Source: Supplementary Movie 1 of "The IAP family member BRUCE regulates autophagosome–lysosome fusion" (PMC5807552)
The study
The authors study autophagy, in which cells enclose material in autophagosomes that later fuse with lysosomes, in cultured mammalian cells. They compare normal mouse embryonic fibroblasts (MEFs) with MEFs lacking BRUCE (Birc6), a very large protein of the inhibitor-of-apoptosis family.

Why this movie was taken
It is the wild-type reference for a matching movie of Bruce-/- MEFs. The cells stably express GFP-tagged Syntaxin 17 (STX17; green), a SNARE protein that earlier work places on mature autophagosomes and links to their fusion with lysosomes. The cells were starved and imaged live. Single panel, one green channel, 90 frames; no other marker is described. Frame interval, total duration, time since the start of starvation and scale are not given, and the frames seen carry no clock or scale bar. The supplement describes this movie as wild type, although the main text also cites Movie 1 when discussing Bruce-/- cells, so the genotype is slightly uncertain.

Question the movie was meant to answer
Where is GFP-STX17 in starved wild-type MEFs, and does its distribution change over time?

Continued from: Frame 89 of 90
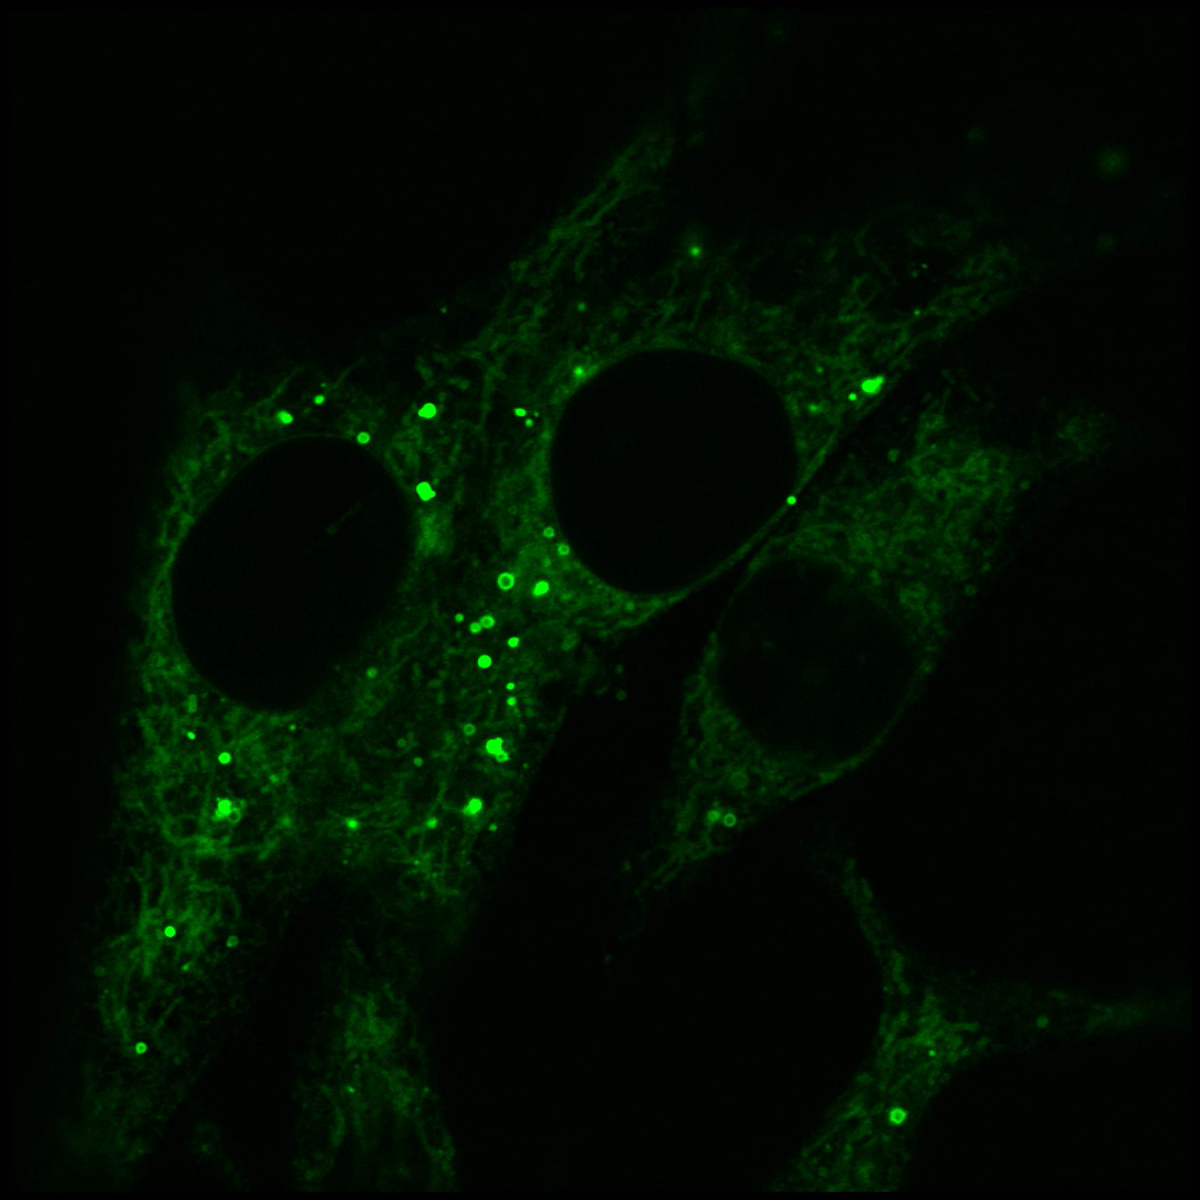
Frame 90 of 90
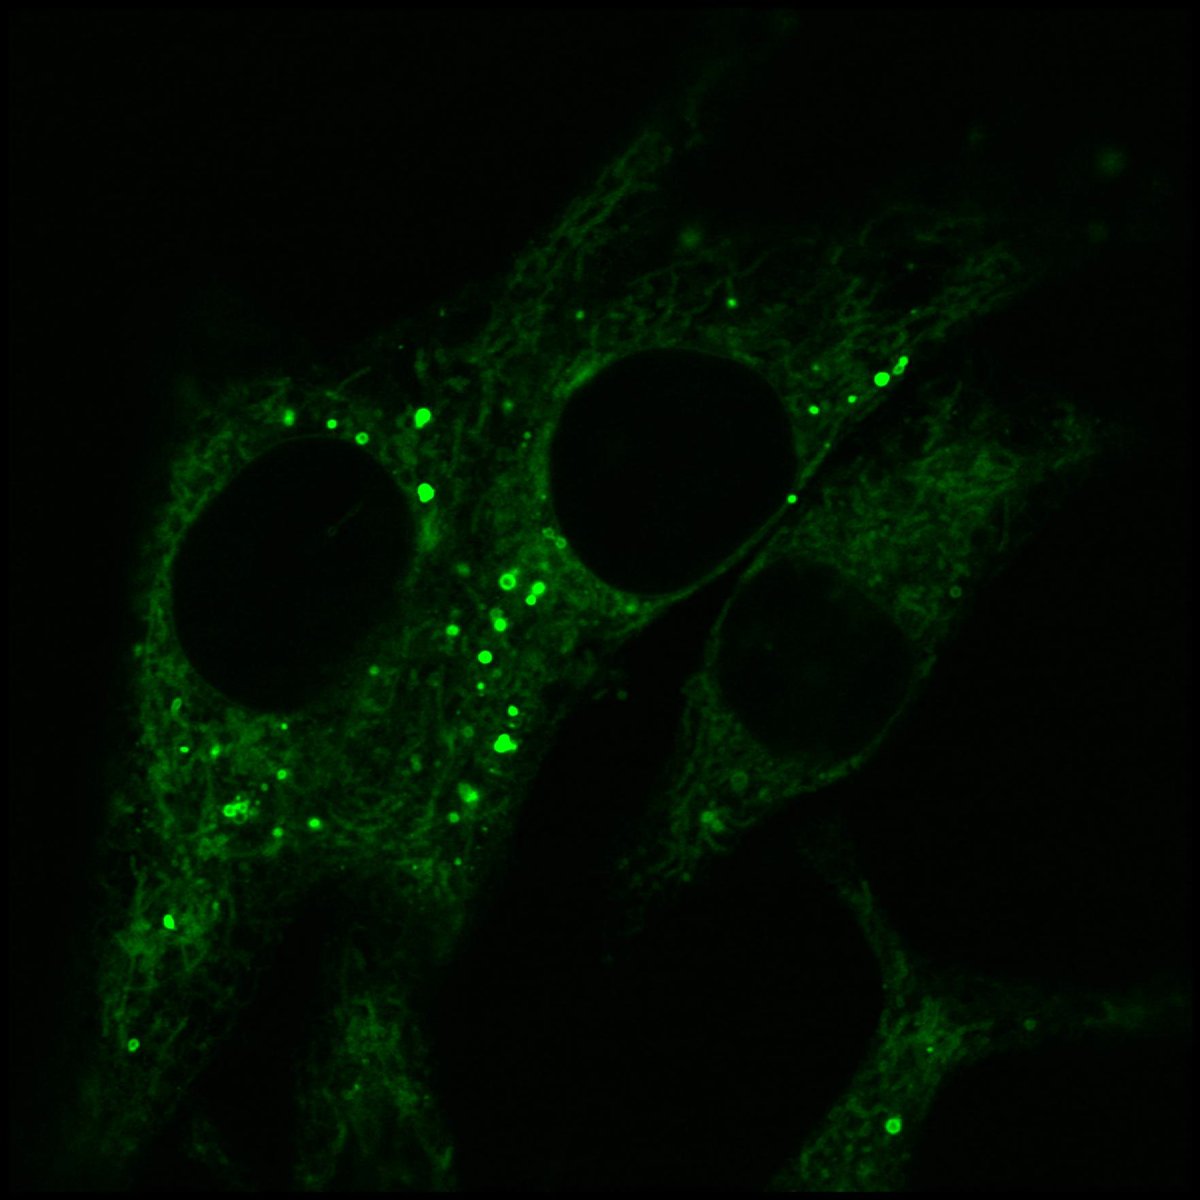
The starved binucleate cell ends the movie with its STX17 vesicles still labelled and rearranging. In this single step, the bright body below the left nucleus gives way to a tight group of small hollow rings and dots, further evidence that such bodies are often several vesicles held together rather than one merged compartment. The newly labelled ring on that nucleus's upper edge stays put and bright, as does the large ring between the nuclei, while smaller neighbours shift, so some vesicles are probably anchored or docked while others are free to move.

The lower-right cell no longer shows its long-lived pair: one irregular bright spot remains. Fusion, overlap, STX17 release or a small depth change could each explain this, and one frame cannot separate them.

The tubular reserve persists to the end. GFP-STX17 therefore stays mainly on reticular membranes, while a small, changing fraction occupies vesicles; whether these reach lysosomes remains untested here.

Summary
In starved cells, autophagosomes enclose cytoplasm and, around closure, acquire STX17, which helps them fuse with lysosomes; STX17 is then thought to leave. Here GFP-STX17 stays mainly on a tubular reserve, probably ER and mitochondria, from frame 1 to frame 90, while a small fraction occupies dots and hollow rings. In the binucleate cell, bright labelled structures rise from about 19 per frame in the first ten frames to about 36 in the last ten, with a dip around frames 31 to 40; over the movie the network dims by about a tenth, so the rise is not a general brightening. Individual vesicles come and go: a ring under the upper nucleus breaks up by frame 19, another appears by frame 50 and is nearly lost by frame 56, and one on the left nucleus more than doubles its signal by frame 89. Some that vanish return a view later, so movement in depth explains part of the apparent gain and loss. Vesicles also move and touch, one shifting toward the left nucleus by frame 69. The lower-right cell makes few rings throughout. Only frame numbers are available, so rates are unknown.

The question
The movie answers this partly. GFP-STX17 lies on a reticular network, faintly at the nuclear rim, and on vesicles whose hollow outlines fit membrane labelling (frames 1, 28, 56 and 90). Its distribution changes: vesicles move, regroup, appear and disappear, and the binucleate cell carries nearly twice as many bright ones late as early. The network persists, so the shift is partial. Without autophagosome, lysosome, ER or mitochondrial markers, the movie cannot confirm vesicle identity or fusion. There is no fed control to tie the changes to starvation, and the genotype is slightly uncertain. In the companion Bruce-/- movie the whole signal falls by about a quarter while bright vesicles decline, so the two trends cannot be compared directly.

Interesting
Labelled vesicles gather tightly without clearly merging; the bright body below the left nucleus resolves into small rings and dots at frame 90. They may be tethered together, waiting for lysosomes. Confidence in clustering is moderate, in tethering low. Fast volumetric imaging with LC3 and LAMP1, plus HOPS depletion, would test it.

Several vesicles sit against the nuclear envelope, including the clump on the left nucleus (frames 65 to 90) and a dot under the upper nucleus that stays through frames 50 to 74. They may be anchored there, or collect where dynein carries them. Confidence in the position is high, in a mechanism low. Envelope and centrosome markers, with nocodazole or dynein inhibition, would help.

A thin, faint line with a small knob at one end keeps its place inside the left nucleus from frame 1 to frame 90, and in places looks double-walled. It is probably a tubular invagination of the nuclear envelope, a form known from other cells (PMC9243388), carrying ER-derived STX17. Confidence in its persistence is high, in its identity moderate. Lamin staining and z-stacks, or correlative electron microscopy, would show whether it is continuous with the envelope.

